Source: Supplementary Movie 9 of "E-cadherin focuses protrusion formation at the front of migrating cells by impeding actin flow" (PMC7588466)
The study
The authors use zebrafish primordial germ cells (PGCs), which migrate singly through the living embryo using bleb-type protrusions, to ask what the cell-cell adhesion molecule E-cadherin does in this migration.

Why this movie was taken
It is one example from a test of how wild-type PGCs behave on contacting somatic cells with reduced E-cadherin. One blastomere of a 32-cell embryo was injected with fluorescent e-cadherin morpholino (MO), giving a clone of treated cells (green). PGCs express LifeAct-mCherry (magenta, actin); in a polarised PGC the brighter region corresponds to the cell front. The dark area is filled with unlabelled wild-type somatic cells. One PGC is labelled "Cell of interest"; a yellow arrow marks the contact point. Light-sheet imaging at 7-9 hours post fertilisation, one stack per minute, z-step 2 µm. The opening frame shows green cells as smooth rendered surfaces; a later part is labelled "Non-processed video". The view may be rotated and the clock may restart between parts. Printed clock 0 to 11 min; scale bar 8 µm.

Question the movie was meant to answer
What happens to the PGC's actin distribution, shape and movement when it contacts the MO-treated cells?

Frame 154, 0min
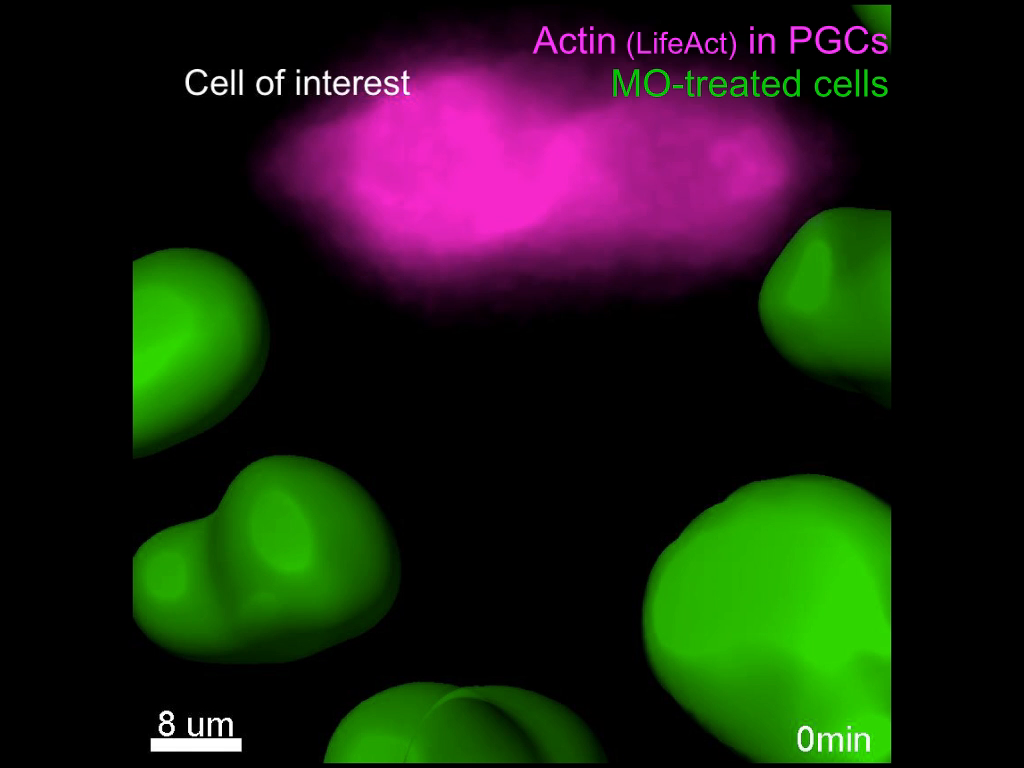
Zebrafish PGCs migrate singly through tightly packed somatic cells. From other work, Rac1-driven actin accumulates first at the future front, and blebs then inflate there while actin flows rearward (PMC9337749). E-cadherin is thought to link this flow to neighbouring cells, giving traction, and may act as friction that slows the flow and keeps the front focused. This mosaic embryo therefore tests whether a PGC meeting a poorly adhesive neighbour keeps its front. The morpholino blocks new E-cadherin production, so treated cells should have less of it rather than none. The dark space is tissue, filled with wild-type cells that can offer normal adhesion.

At 0 min the PGC signal lies among these unlabelled cells, with treated cells scattered nearby. No contact is marked, although the nearest treated cell sits close to the dimmer end. LifeAct is strong in one half and weaker in the other, with a small bright patch at the far tip. The signal spans some 45–50 µm, long for one PGC, a notch divides it, and the "cell of interest" label sits beside the brighter half. That half is therefore probably the tested PGC, abutting a second one. Its LifeAct is spread broadly through the body, so neither a front nor a direction of travel can be assigned yet.

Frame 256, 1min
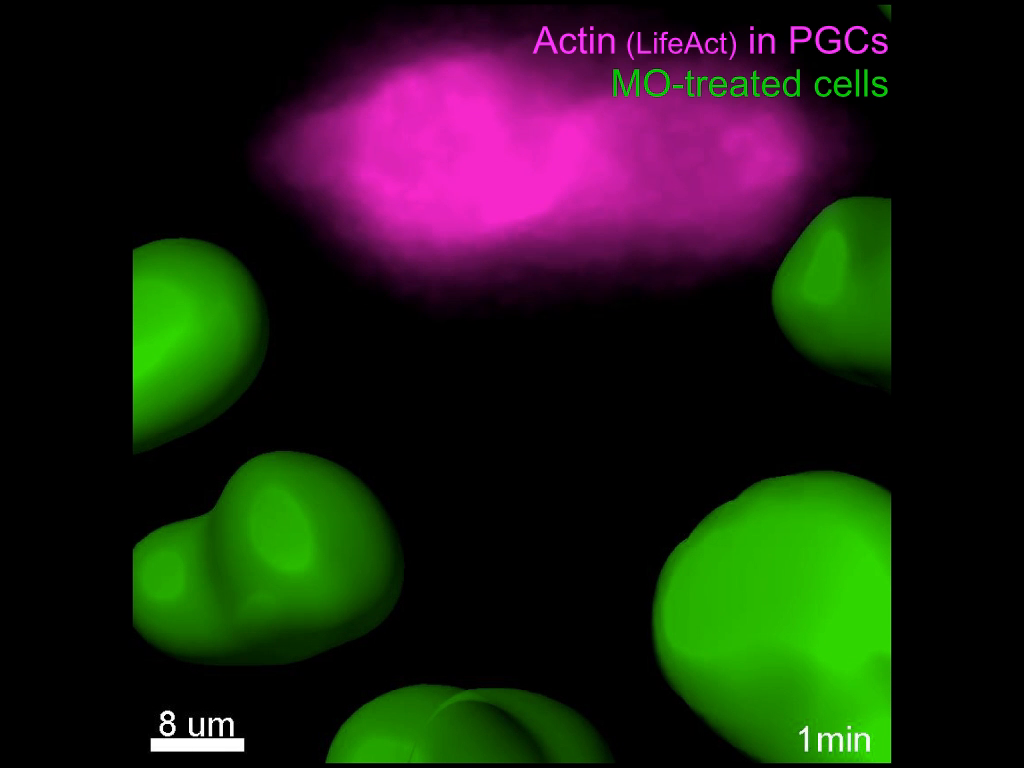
The PGC shows no detectable change in polarity, shape or position over this minute. The stronger LifeAct half, the dimmer half, the notch and the small patch at the far tip all keep their arrangement. The slight spreading of the treated cells reflects a small zoom and shift of the view, since the scale bar lengthens too and all the cells move together, so it is not migration. The nearest treated cell is still close to the dimmer end, with no contact marked.

In other work, migrating PGCs advance a few micrometres per minute and form blebs within about a minute, so a moving cell might have shown some displacement or a new protrusion. The PGC may be pausing, but even the fine LifeAct texture is nearly identical, so this could be essentially the same stack shown under a new clock reading. It therefore serves as a pre-contact baseline, and whether the signal is one PGC or two remains open.

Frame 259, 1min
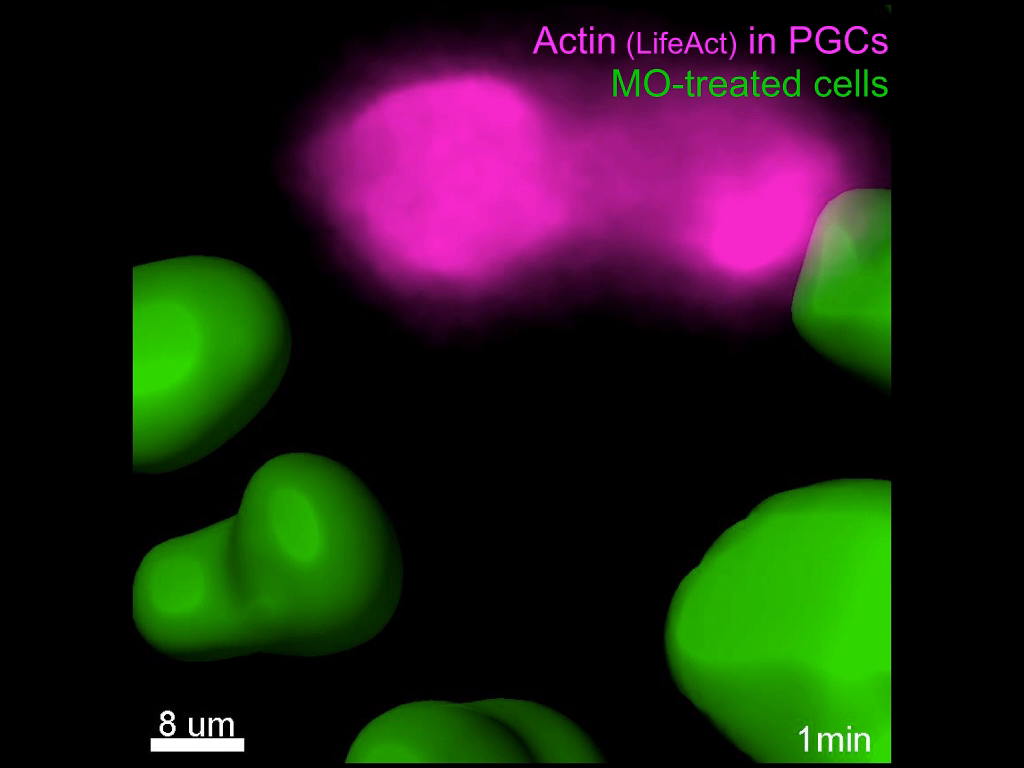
The end of the PGC signal nearest the treated cell has become strongly actin-rich, so a PGC there is probably building a front facing this neighbour. The small LifeAct patch has grown into a compact accumulation about 10 µm across, while the stretch behind it stays dim, as expected of a polarised cell's rear. In other work, Rac activity and actin polymerisation enrich this network at the PGC front (PMC8260996).

A deeper waist and an actin-rich body about 17 µm across on the far side favour two abutting PGCs, though one cell with two actin-rich ends is not excluded. The far body, which carried the "cell of interest" label, still shows LifeAct throughout and no clear front.

LifeAct haze now overlaps the treated cell's edge, suggesting contact or near-contact, although overlap in depth could look similar. Forward movement is small, since most of the shift is shared with other cells. The clock still reads 1 min, so the preceding view was probably the earlier stack.

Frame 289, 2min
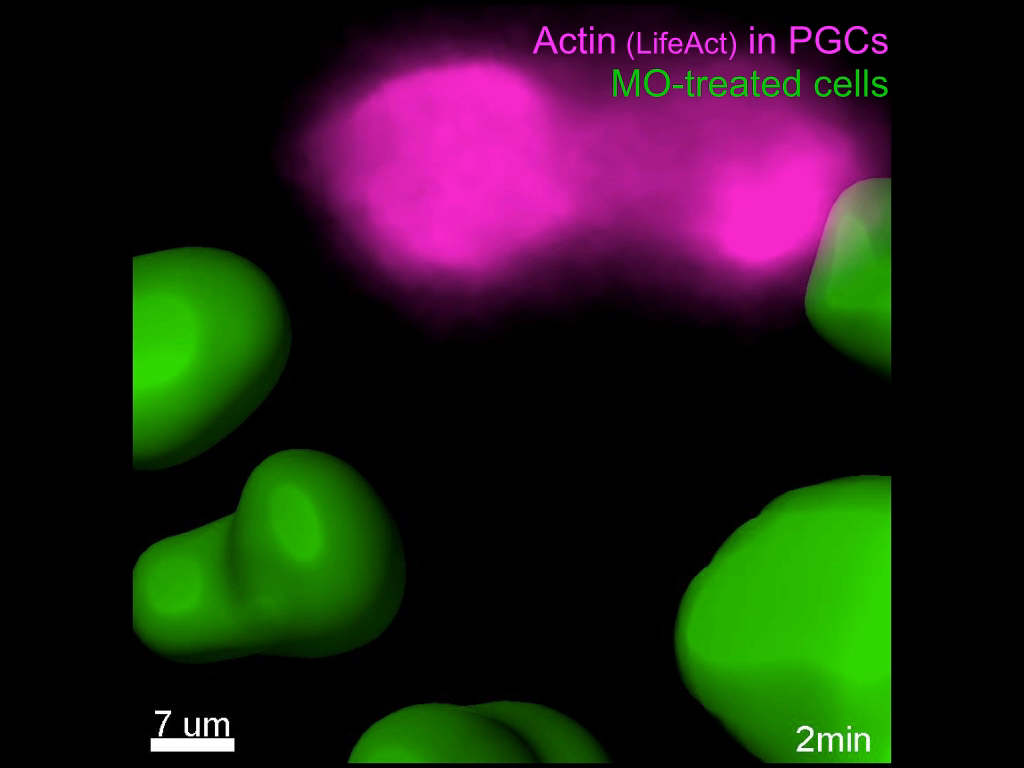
The PGC facing the treated cell shows no detectable change: its actin-rich end, the dimmer stretch behind it and the larger actin-rich body beyond the waist keep their arrangement. The LifeAct haze still overlaps the treated cell's edge by the same amount, so the PGC has neither advanced along this neighbour nor pulled away. The slight outward drift is shared by all the cells and comes from a continuing zoom and shift of the view.

Even the fine LifeAct texture is preserved, although cortical actin in other migrating cells is typically remodelled within seconds to tens of seconds. This is therefore probably the same stack, with the clock running ahead of the next one, and cannot show that the PGC held a stable front for a minute. Whether losing normal adhesion at this possible contact disturbs its polarity is still untested, and one cell or two remains unresolved.

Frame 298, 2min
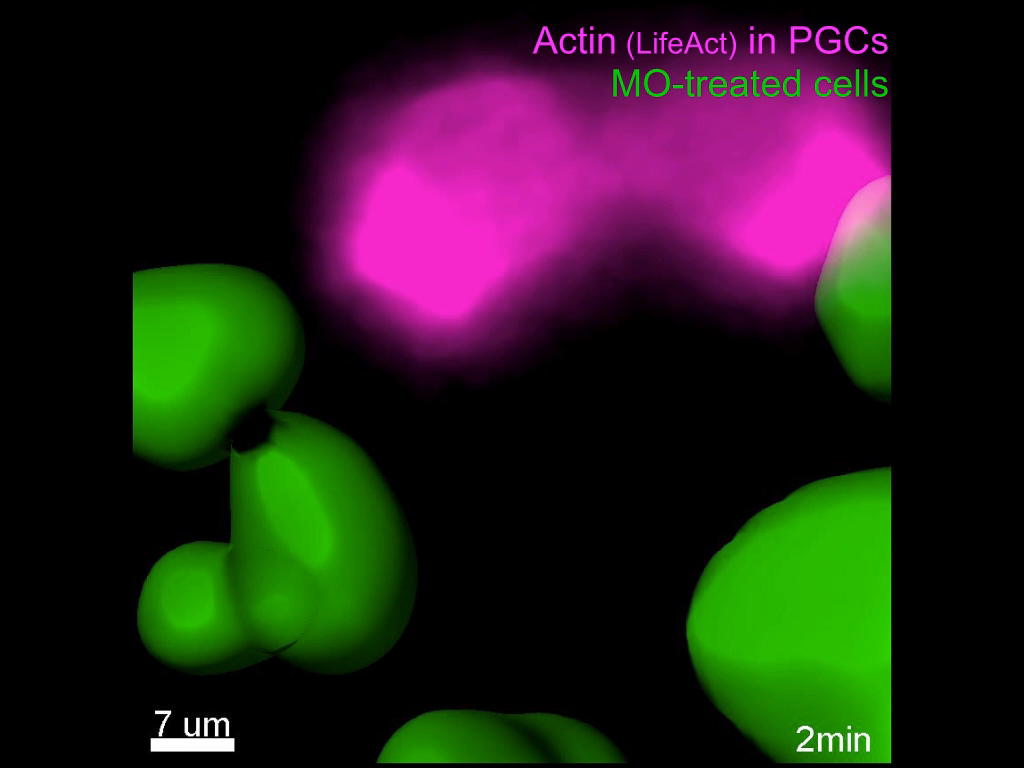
The PGC on the far side of the waist has polarised. LifeAct that was spread through its body is now concentrated in a patch about 13 µm across, on the side facing the treated cells below it, while the rest of the cell has dimmed. This edge has bulged a few micrometres in that direction beyond the shared drift, as expected of a new front with polymerising actin and a protrusion. The bright patch remains several micrometres from the treated cell, so contact is unlikely to have triggered the polarisation.

The other PGC keeps its front, where actin now forms a broader band that overlaps its treated neighbour more, so possible contact has not dispersed it. Two opposed fronts with dim regions meeting at a deeper waist strengthen the case for two PGCs, possibly recent daughters.

The treated cells also changed shape, one now reaching its neighbour, so they are deforming rather than inert obstacles. The abrupt change across all cells supports a new stack, which cannot show the order of events.

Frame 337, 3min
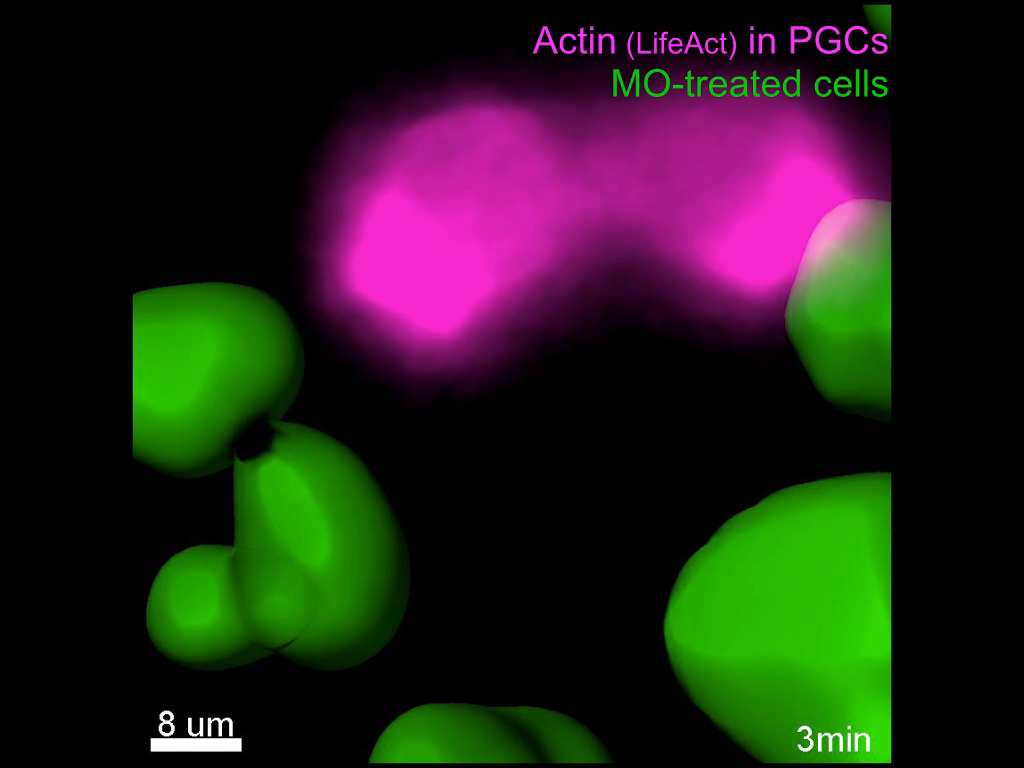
Neither PGC front shows a detectable change over this interval. The PGC beside the treated cell keeps its LifeAct-rich band, its dimmer rear and the same overlap with this neighbour, and the other PGC keeps its compact front a few micrometres short of the treated cells on its side. All the cells shift together smoothly as the view moves and slightly zooms out, so the PGCs have not migrated. Because the fine actin texture persists, this is probably still the same stack, and it cannot show that either front was stable for a minute.

The moved view does bring more of the treated neighbour into sight and shows the PGC's actin-rich end almost whole. The band lies broadly along the side facing that cell, as expected if the front is pressed against it, although overlap in depth remains possible. Any effect of low E-cadherin, such as a dispersing or relocating front, has yet to appear.

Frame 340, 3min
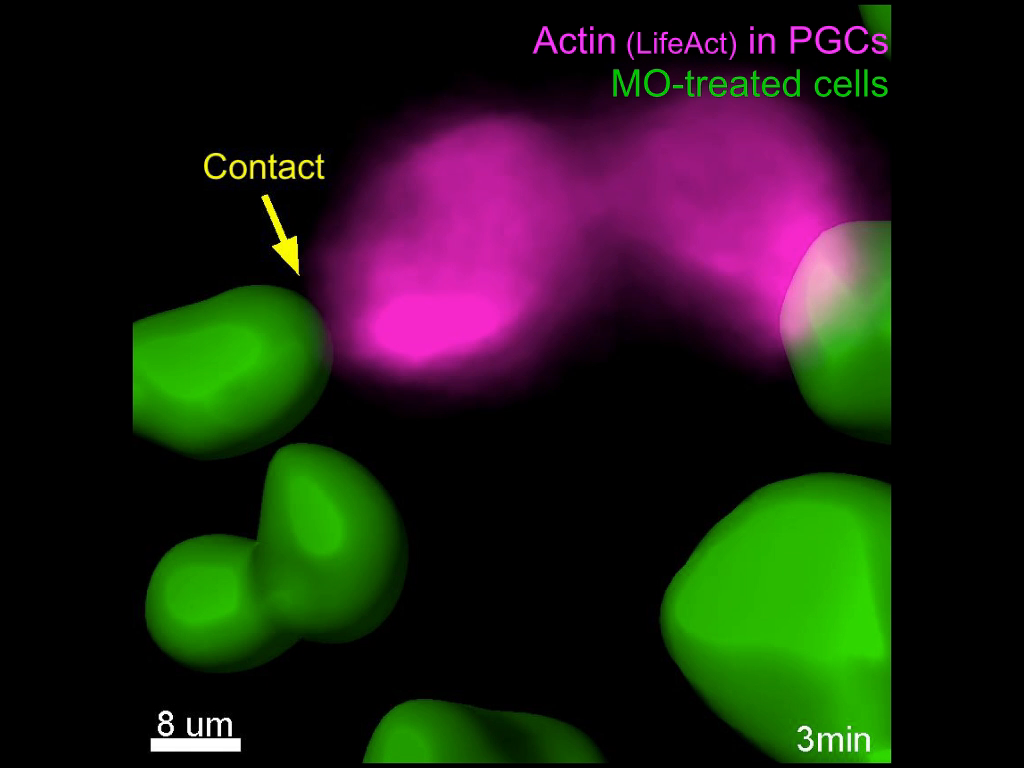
The PGC farther from the original treated neighbour now touches a different treated cell at the marked contact, so it is probably the cell being tested. That treated cell has extended 2–3 µm toward the PGC while the PGC's own facing edge hardly advanced, so the neighbour's deformation helped close the gap.

The PGC's front has also reorganised. Its broad LifeAct patch has become a thinner band along an adjacent edge, which has moved a few micrometres into the dark, wild-type-filled tissue, leaving the contact side dimmer. The front may already be turning away from the poorly adhesive cell, perhaps because actin is less well anchored there. However, contact and reorganisation appear in the same stack, so ordinary front wandering is equally possible.

The other PGC's actin-rich front has dimmed and shrunk to a strip along its treated neighbour. I noted that possible contact had not dispersed this front; it is now weakening, though the cause is unclear.

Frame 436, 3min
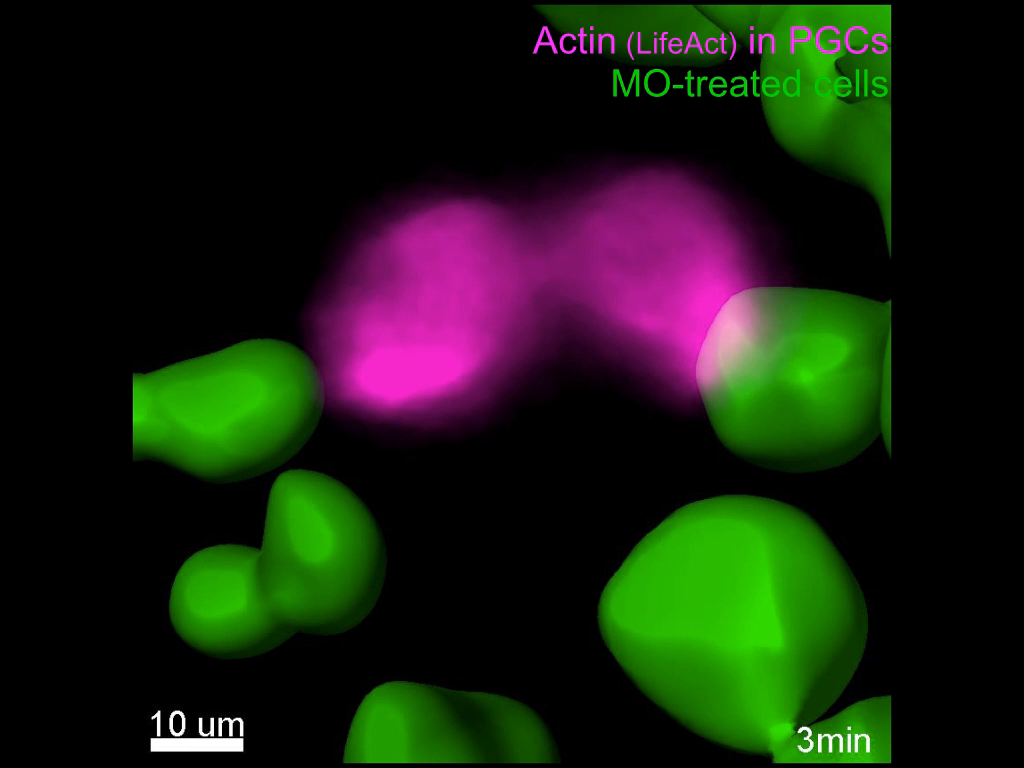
Neither PGC changes detectably here. The view zooms out smoothly and all the cells shrink together, while the fine LifeAct texture persists, so this is probably still the stack in which contact was marked. The tested PGC keeps an actin band about 11 µm long and a dimmer body, and the other PGC keeps its weakened strip against its treated neighbour. The PGC's response after contact therefore cannot be judged yet.

The wider view does clarify the surroundings. The tested PGC touches its treated neighbour at the flank of its front: the near end of the actin band lies only 4–5 µm from that cell, while the band itself faces wild-type-filled tissue. My suggestion that the front was already turning away was therefore too strong. More treated cells lie beyond the other PGC, some touching one another, so treated and normal tissue are interspersed. The PGC probably has normally adhesive partners available on other sides if its front relocates.

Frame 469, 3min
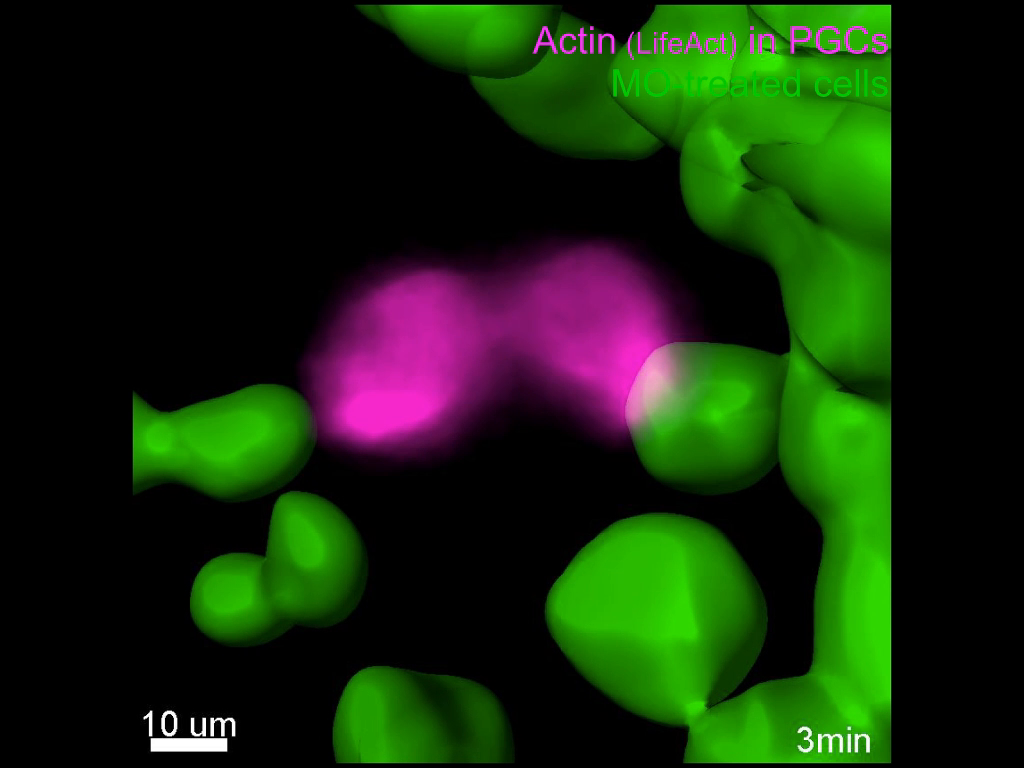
The PGCs show no detectable response in this interval. The tested PGC still touches its treated neighbour at the flank of its front, with the actin band 4–5 µm away. The other PGC keeps its actin strip against its own treated neighbour. All the cells shrink with the scale bar and the fine LifeAct texture persists, so this is probably the same stack in a widening view and says nothing about whether the front survives contact.

The wider view does refine my description of the tissue as interspersed. Beyond the other PGC, treated cells form a nearly continuous mass, which its treated neighbour touches, whereas around the tested PGC they lie singly or in small groups among wild-type cells. In other work, intercalation during epiboly scatters clones this way. The mass probably stays together through residual adhesion or confinement by surrounding tissue, although surface rendering can merge close neighbours. The tested PGC therefore faces a more mixed adhesive environment than its companion.

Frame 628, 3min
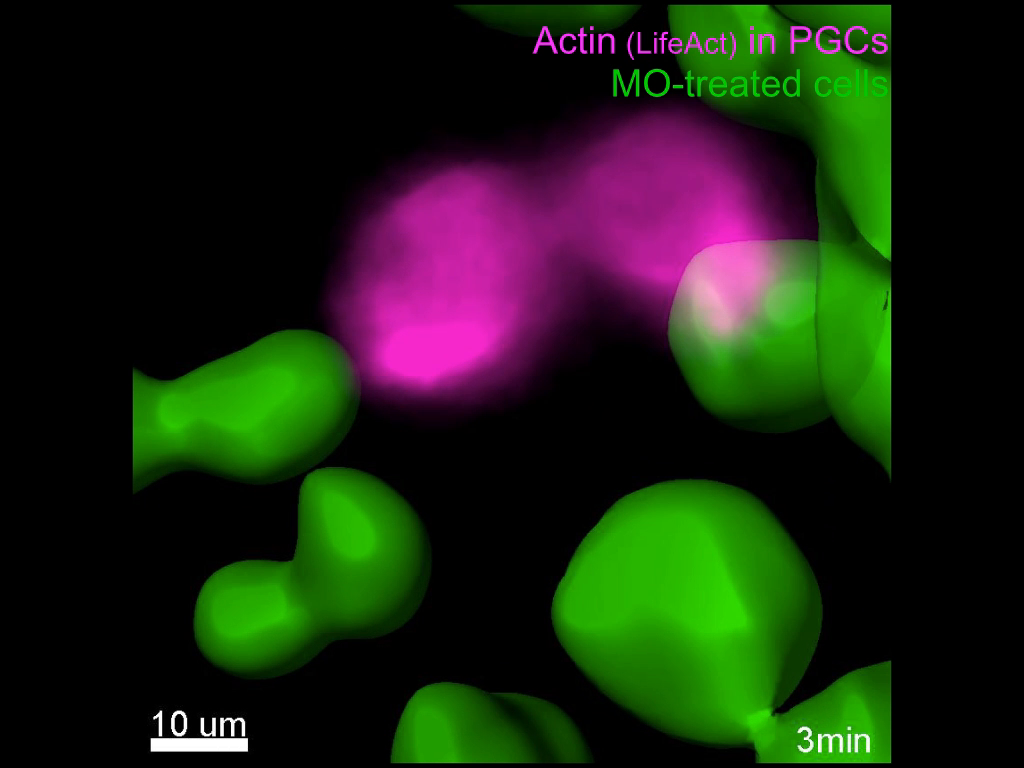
Neither PGC has detectably responded yet: the same cells, still at 3 min, are being viewed from a turning angle, and the LifeAct pattern changes only as a rotated object would. What happens to the front after contact remains untested.

The rotation does help with the anatomy. The tested PGC's edge stays against its treated neighbour as the view turns, which supports real contact or very close apposition. Its compact actin band, about 11 µm long, remains beside that contact and still faces mainly wild-type-filled tissue, so the cell is polarised as the test begins. The dim cleft between the two rounded, roughly 20 µm bodies is now clearer, further favouring two PGCs.

The other PGC's actin-rich edge overlaps its treated neighbour more from this angle. Part of that overlap is therefore depth projection, and my earlier description of a strip pressed along this neighbour was too confident, although they may still touch.

